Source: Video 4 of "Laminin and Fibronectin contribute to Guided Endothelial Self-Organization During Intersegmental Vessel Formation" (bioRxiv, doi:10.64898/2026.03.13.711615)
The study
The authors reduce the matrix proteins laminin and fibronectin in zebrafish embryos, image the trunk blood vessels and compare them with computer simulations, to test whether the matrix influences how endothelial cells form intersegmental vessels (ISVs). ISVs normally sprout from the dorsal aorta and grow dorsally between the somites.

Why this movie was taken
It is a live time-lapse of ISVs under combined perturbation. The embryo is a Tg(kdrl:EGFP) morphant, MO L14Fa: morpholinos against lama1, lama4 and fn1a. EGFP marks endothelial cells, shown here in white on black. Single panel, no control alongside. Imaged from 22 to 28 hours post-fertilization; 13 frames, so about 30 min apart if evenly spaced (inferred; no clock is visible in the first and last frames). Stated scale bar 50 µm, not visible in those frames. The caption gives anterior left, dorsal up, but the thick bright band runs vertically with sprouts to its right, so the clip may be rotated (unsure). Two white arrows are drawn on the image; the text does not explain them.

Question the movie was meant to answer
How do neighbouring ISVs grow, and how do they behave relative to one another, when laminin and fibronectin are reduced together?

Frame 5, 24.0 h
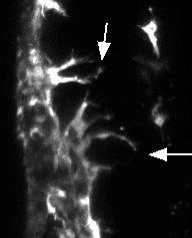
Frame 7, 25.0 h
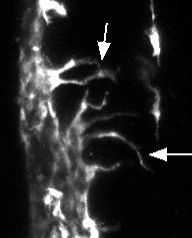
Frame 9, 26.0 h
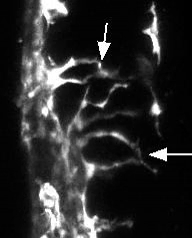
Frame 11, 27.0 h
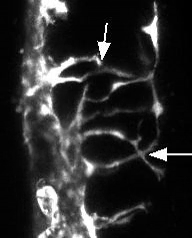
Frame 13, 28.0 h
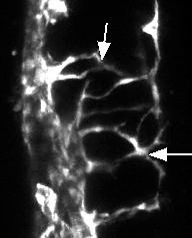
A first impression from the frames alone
Cell bodies seem to wait while processes explore, then move forward in one step around or after contact. Seen: the swelling on the lower limb stays nearly in place from 25.5 to 27.0 h although the limb has met the arm by 26.0 h, then is at the crossing at 27.5 h. The bright stretch on the arching arm stays put until 27.5 h and bright material is at the crossing by 28.0 h. The twig's swelling makes its largest step between 26.5 and 27.0 h, when the twig joins the dorsal strand, and smaller steps after. In each case the process behind thins. Established: endothelial bodies follow leading processes, and junctions can carry traction. Inference: a new cell-cell junction may replace the weakened matrix as the anchor that lets the body be pulled forward, so moves come in bursts tied to contact instead of steadily. Three cases and 30 min sampling make the order suggestive only.

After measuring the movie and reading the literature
Vessel cell bodies pause, then jump unevenly
In one zebrafish embryo with reduced laminin and fibronectin, three of five bright thickenings on thin vessel processes (probably cell bodies) sat still and then jumped forward, but the jumps fell no closer to the moment of touching another cell than chance would give, so the movie does not show that contact triggers them.

The claim needs three tests that this material cannot give: a control time-lapse, a nuclear label and a junction or force marker. The one test that could be run, whether jumps fall near contact, came out at chance. What follows concerns seven bright bodies in one embryo.

The first reader proposed that endothelial cell bodies wait while thin processes explore, then move in one step around or after contact, because a new junction replaces the weakened matrix as an anchor. Pausing and jumping is real in three of the five bodies that move. The lower-limb swelling moves at most 1.2 px per interval, then 24.8 px between frames 11 and 12. The outer stretch of the arching arm moves at most 2.4 px, then 17.5 px between frames 12 and 13. A dorsal body, not listed by the reader, moves at most 1.4 px, then 10.5 px. The twig and the bottom sprout advance by graded steps. Drift is below half a pixel. Fluorescence lost behind is roughly regained ahead in the twig and arch; the lower limb supplies only about 55% of the crossing's gain.

The largest step falls at or after contact in four of five bodies, but random placement would give 3.3 (P = 0.42). It falls in the contact interval or the next in two of five, against 1.8 expected. Five bodies give little power, so a link is unsupported, not disproved. Lags run from one interval before to four after. The bottom sprout's gap is at background when its largest step begins, though a touch within that 30 min is possible. Two bright stretches on joined processes never jump. The time of the twig's contact is itself uncertain because of haze.

My own first refinement, that bodies move when tips reach dorsal level, fits only two of four processes and is dropped: the arch tip was there by frame 8. The simplest remaining account is ordinary leading-process-first migration with uneven body advance. That is an inference, since no control shows normal pacing.

The preprint uses the movie only to document a lateral fusion, and its growth plots cannot show pauses. Its other figures of this condition show end-stage form. The nearest paper I opened, PMC6119192, already describes endothelial cells using each other as a substrate, with VE-cadherin contacts as anchors. What remains new is only a coarse step pattern in one matrix-depleted embryo. Imaging nuclei and junctions every 2-3 min in controls and morphants would settle it.

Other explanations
1. A new cell-cell junction is the anchor that pulls the body (first reader): about 12%. For: lower limb, arch and dorsal body jump after contact; PMC6119192 describes VE-cadherin contacts as an anchor. Against: timing at chance, lags from -1 to 4 intervals, two joined bodies that stay. No junction or force marker.
2. Linkage to the dorsal vessel line, direct or through the crossing, releases bodies: about 8%. For: the crossing gains a weak dorsal link at frame 11 (6 to 22) before the lower-limb and arch jumps; twig and dorsal body move near dorsal joining. Against: bottom sprout moves before a resolved link; chosen after seeing the data.
3. Cytoplasm redistribution, compaction or focus change seen as movement: about 10%. For: no nuclear label; only about 55% of the crossing's gain is explained by the lower limb; brightness rises. Against: near-balanced loss and gain in twig and arch.
The remaining 10% is left undecided.

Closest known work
Nearest: PMC6119192 (opened at passages), zebrafish DLAV anastomosis and ISVs. Same: endothelial cells 'use each other as migratory substrates via VE-cadherin', adhesion patches serve as anchors, nuclear rearrangement is slower in cdh5 mutants. Differs: no matrix depletion, roughly 6 min junction oscillations, traction thought to act locally and not along the whole cell; no body jump after contact in the passages read. Left as new: only the coarse pause-and-jump pattern in a lama1/lama4/fn1a morphant, with no shown cause.
PMC11841990 (opened at passages): tip-cell front and nuclear displacement plotted separately in ISVs; aquaporin mutants, no contact analysis found.
PMC8380458 (opened at passages): filopodial contact and junction ring during anastomosis; no body step after contact found.
PMC6594931 (opened, keywords for pauses not found; abstract): uneven movements with U-turns in explants.
PMC7490296 (abstract only): neurons alternate process extension and body translocation.

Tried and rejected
Drift, duplicates, splice: rejected. Threshold dependence: pattern holds at 40 and 90, but the size of the bottom sprout's step depends on method, so my earlier 'equal jump' is withdrawn. Brightening alone: rejected for twig and arch, not for the lower limb. Contact as trigger: chance-level timing. Arrival at dorsal level as trigger: only 2 of 4 processes, dropped. Failed measurements: box edge error (rerun); whole-box centroid of the lower limb includes arch material; far-arch tip trace was contaminated by the drawn arrow and not used. Eight literature searches; no title or abstract returned describes a contact-triggered endothelial body jump under matrix loss.

